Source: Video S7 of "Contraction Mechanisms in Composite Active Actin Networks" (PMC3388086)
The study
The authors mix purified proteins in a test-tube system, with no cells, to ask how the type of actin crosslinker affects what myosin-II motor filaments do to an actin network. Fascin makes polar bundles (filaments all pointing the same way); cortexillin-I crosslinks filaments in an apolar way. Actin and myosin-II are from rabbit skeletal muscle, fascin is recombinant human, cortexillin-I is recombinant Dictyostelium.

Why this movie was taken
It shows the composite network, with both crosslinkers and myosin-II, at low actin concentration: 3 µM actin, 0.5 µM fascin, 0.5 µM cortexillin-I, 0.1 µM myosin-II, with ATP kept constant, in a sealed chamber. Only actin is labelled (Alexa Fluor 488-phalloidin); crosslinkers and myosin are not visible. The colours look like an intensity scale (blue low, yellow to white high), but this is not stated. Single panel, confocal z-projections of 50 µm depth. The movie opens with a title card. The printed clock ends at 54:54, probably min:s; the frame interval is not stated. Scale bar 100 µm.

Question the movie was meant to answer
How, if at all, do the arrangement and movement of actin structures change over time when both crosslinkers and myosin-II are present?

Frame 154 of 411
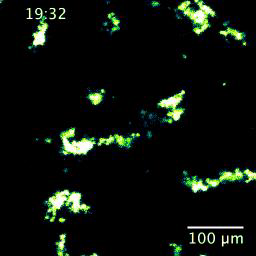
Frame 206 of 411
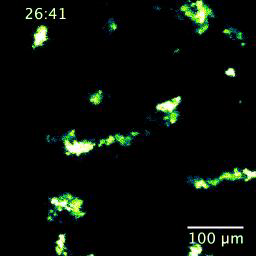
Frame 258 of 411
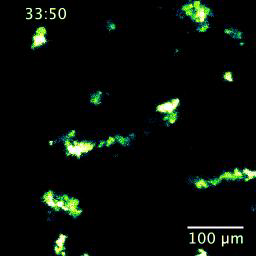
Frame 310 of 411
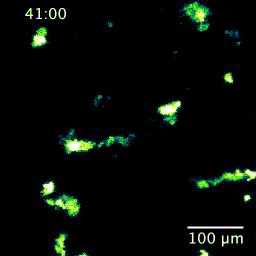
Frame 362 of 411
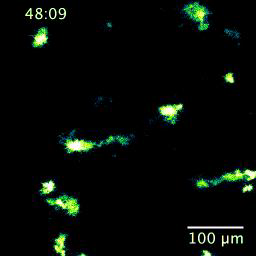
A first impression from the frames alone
Several rare changes fall within about three minutes of a long quiet period. Seen: during the arrested phase, the lower-left lobe separates from about 35:05, the cluster above the tuft loses much of its signal in one step near 34:48, and by about 37:09–37:25 the outlying focus at the tuft's left end is gone as a distinct spot, with the tuft's core rounder. The neighbouring minutes are almost static. Inference: the sites may share hidden actin links, so that one failure passes load to others, as in an avalanche in an ageing gel. A small disturbance of the chamber or a focus change could also trigger all three, although many other aggregates do not shift.

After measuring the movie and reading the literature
Late actin clump changes: no proven link
Three neighbouring actin clumps really do change within about three minutes late in the movie, but two of the changes were already under way and similar jumps occur at other times, and one movie is too little data to tell whether the clumps are secretly linked.

The test that would settle this claim came out weak, so that comes first. I asked whether abrupt changes in the aggregates bunch in time more than shuffled event trains do. They do not clearly do so, but the same test found only 5 of 40 planted three-cluster cascades and 9 of 40 six-cluster ones. It therefore cannot exclude a small chain of linked failures. Replicates, depth positions and sight of the links are not available.

The movie shows actin clumps left after contraction of a network held by fascin and cortexillin. All three named changes exist, but only one is abrupt. The cluster above the tuft halves its displayed signal in one frame at 34:48 and jumps at least 5 µm towards the tuft with its satellite. It drops again at 36:11 and makes comparable steps at frames 186 and ~345. The lower-left lobe separates over minutes, having begun to drift earlier. The focus at the tuft's left end is not lost: it creeps, accelerates, and slides about 27 µm into the tuft. At 34:48 no other tracked aggregate moves by more than half a pixel, and the field does not shift, so a knock or refocus is excluded.

The named window holds 13 of 61 events, from 8 of 12 aggregates, where 7.6 events are expected, but it was chosen by eye. Allowing any window of similar length gives p = 0.12 for events and 0.057 for aggregates; a stricter threshold gives about 0.6. The cortexillin-only movie S3, with 42 clusters, gives similar borderline values, so the composite does not stand out.

Some observations favour linkage. The top cluster and the cluster above the tuft, about 130 µm apart, drop in the same frame at 36:11. Lobe and focus approach one another until the focus turns back, about when the lobe stops. Both were noticed afterwards. Faint links cannot be checked because dark areas are clipped and block-compressed.

The best explanation, inferred, is ordinary stop-and-go motion, which the paper reports for this composite and plots with depth. The paper also shows bundles and cluster-linking arms, and attributes vanishing clusters in S3 to fusion outside the imaged depth. The nearest known work, from the same group, reports synchronised motion over hundreds of microns in fascin networks and credits weak connectivity. What would be new is such coupling in a late composite gel. That remains possible and unproven.

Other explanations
(a) Hidden shared actin links, so that one slip passes load to neighbours: about 23%. For: clusters 3 (top) and 8, ~130 µm apart, both drop in frame 275. The top cluster's only step loss after frame 200 falls on one of cluster 8's late steps; chance ~1.5% for an exact hit and ~4% within one frame, computed after seeing it. The lobe moves up towards the focus while the focus moves down, then the focus turns back into the tuft at ~271-276 as the lobe stops at ~277. Several aggregates also change at ~184-186. EM of this composition shows bundles joining dense regions, still present at 20 min (Fig S4C). Against: cluster 8's main step at 265 has no matching step among the other tracked aggregates; same-frame and near-frame pairs are not in excess (11 against 8.2 and 25 against 24.5). No link can be seen, but none could be: dark areas are clipped and compressed in blocks.

(b) Chamber knock, drift or focus step: about 3%. Against: no common shift or intensity step; changes spread over frames 258-284.

(c) Compression or display artefact: about 2%. Steps persist and involve displacement; bleaching cannot give one-frame local drops.

(d) Avalanche in an ageing gel in the strict sense: under 5%, a subset of (a). It needs event sizes, waiting times and replicates, none available.

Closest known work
PMC3162599 (opened; Köhler, Schaller and Bausch 2011), the nearest: in actin/fascin/myosin networks, structures up to hundreds of microns apart synchronise movement for ~30 s, attributed to weak far-reaching connectivity; highest at intermediate ATP (up to 0.1 mM), rare at high ATP. Same: intermittent motion and the idea of unseen long-range links. Differs: fascin only, a common direction of motion; here cortexillin is present and a few discrete events differ in direction. Left as new: only that such links might persist in a nearly arrested composite gel, which is not established.

PMC3388086 (opened, source): same movie; stop-and-go motion and cluster-linking arms reported, event timing not analysed.

PMC5783953, PMC5007339, PMC6018151 (search hits, not opened): pulsation, contraction and sheet buckling; not recognisable from the openings as this case. A search for cytoskeletal avalanches returned no direct match.

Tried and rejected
Rejected: common drift, focus or intensity step; repeated frames; loss of the outlying focus, which slides into the tuft. Not shown, but not excluded: bunching of events (p 0.05-0.16 at 22 frames, 0.6 with a stricter threshold) and near-simultaneous pairs (p 0.19-0.50). The timing test itself has low power: 5 of 40 and 9 of 40 planted cascades found. S3, tested the same way with 42 clusters and 127 events: p 0.052 and 0.063 at 22 frames, no same-frame excess (p 0.138), so no contrast between the gels can be claimed. Direct view of links: uninformative because of codec blocks. The event detectors do find visible cases: cluster 8 at 186, 265 and 345, and the right-edge spot's jump at 382.

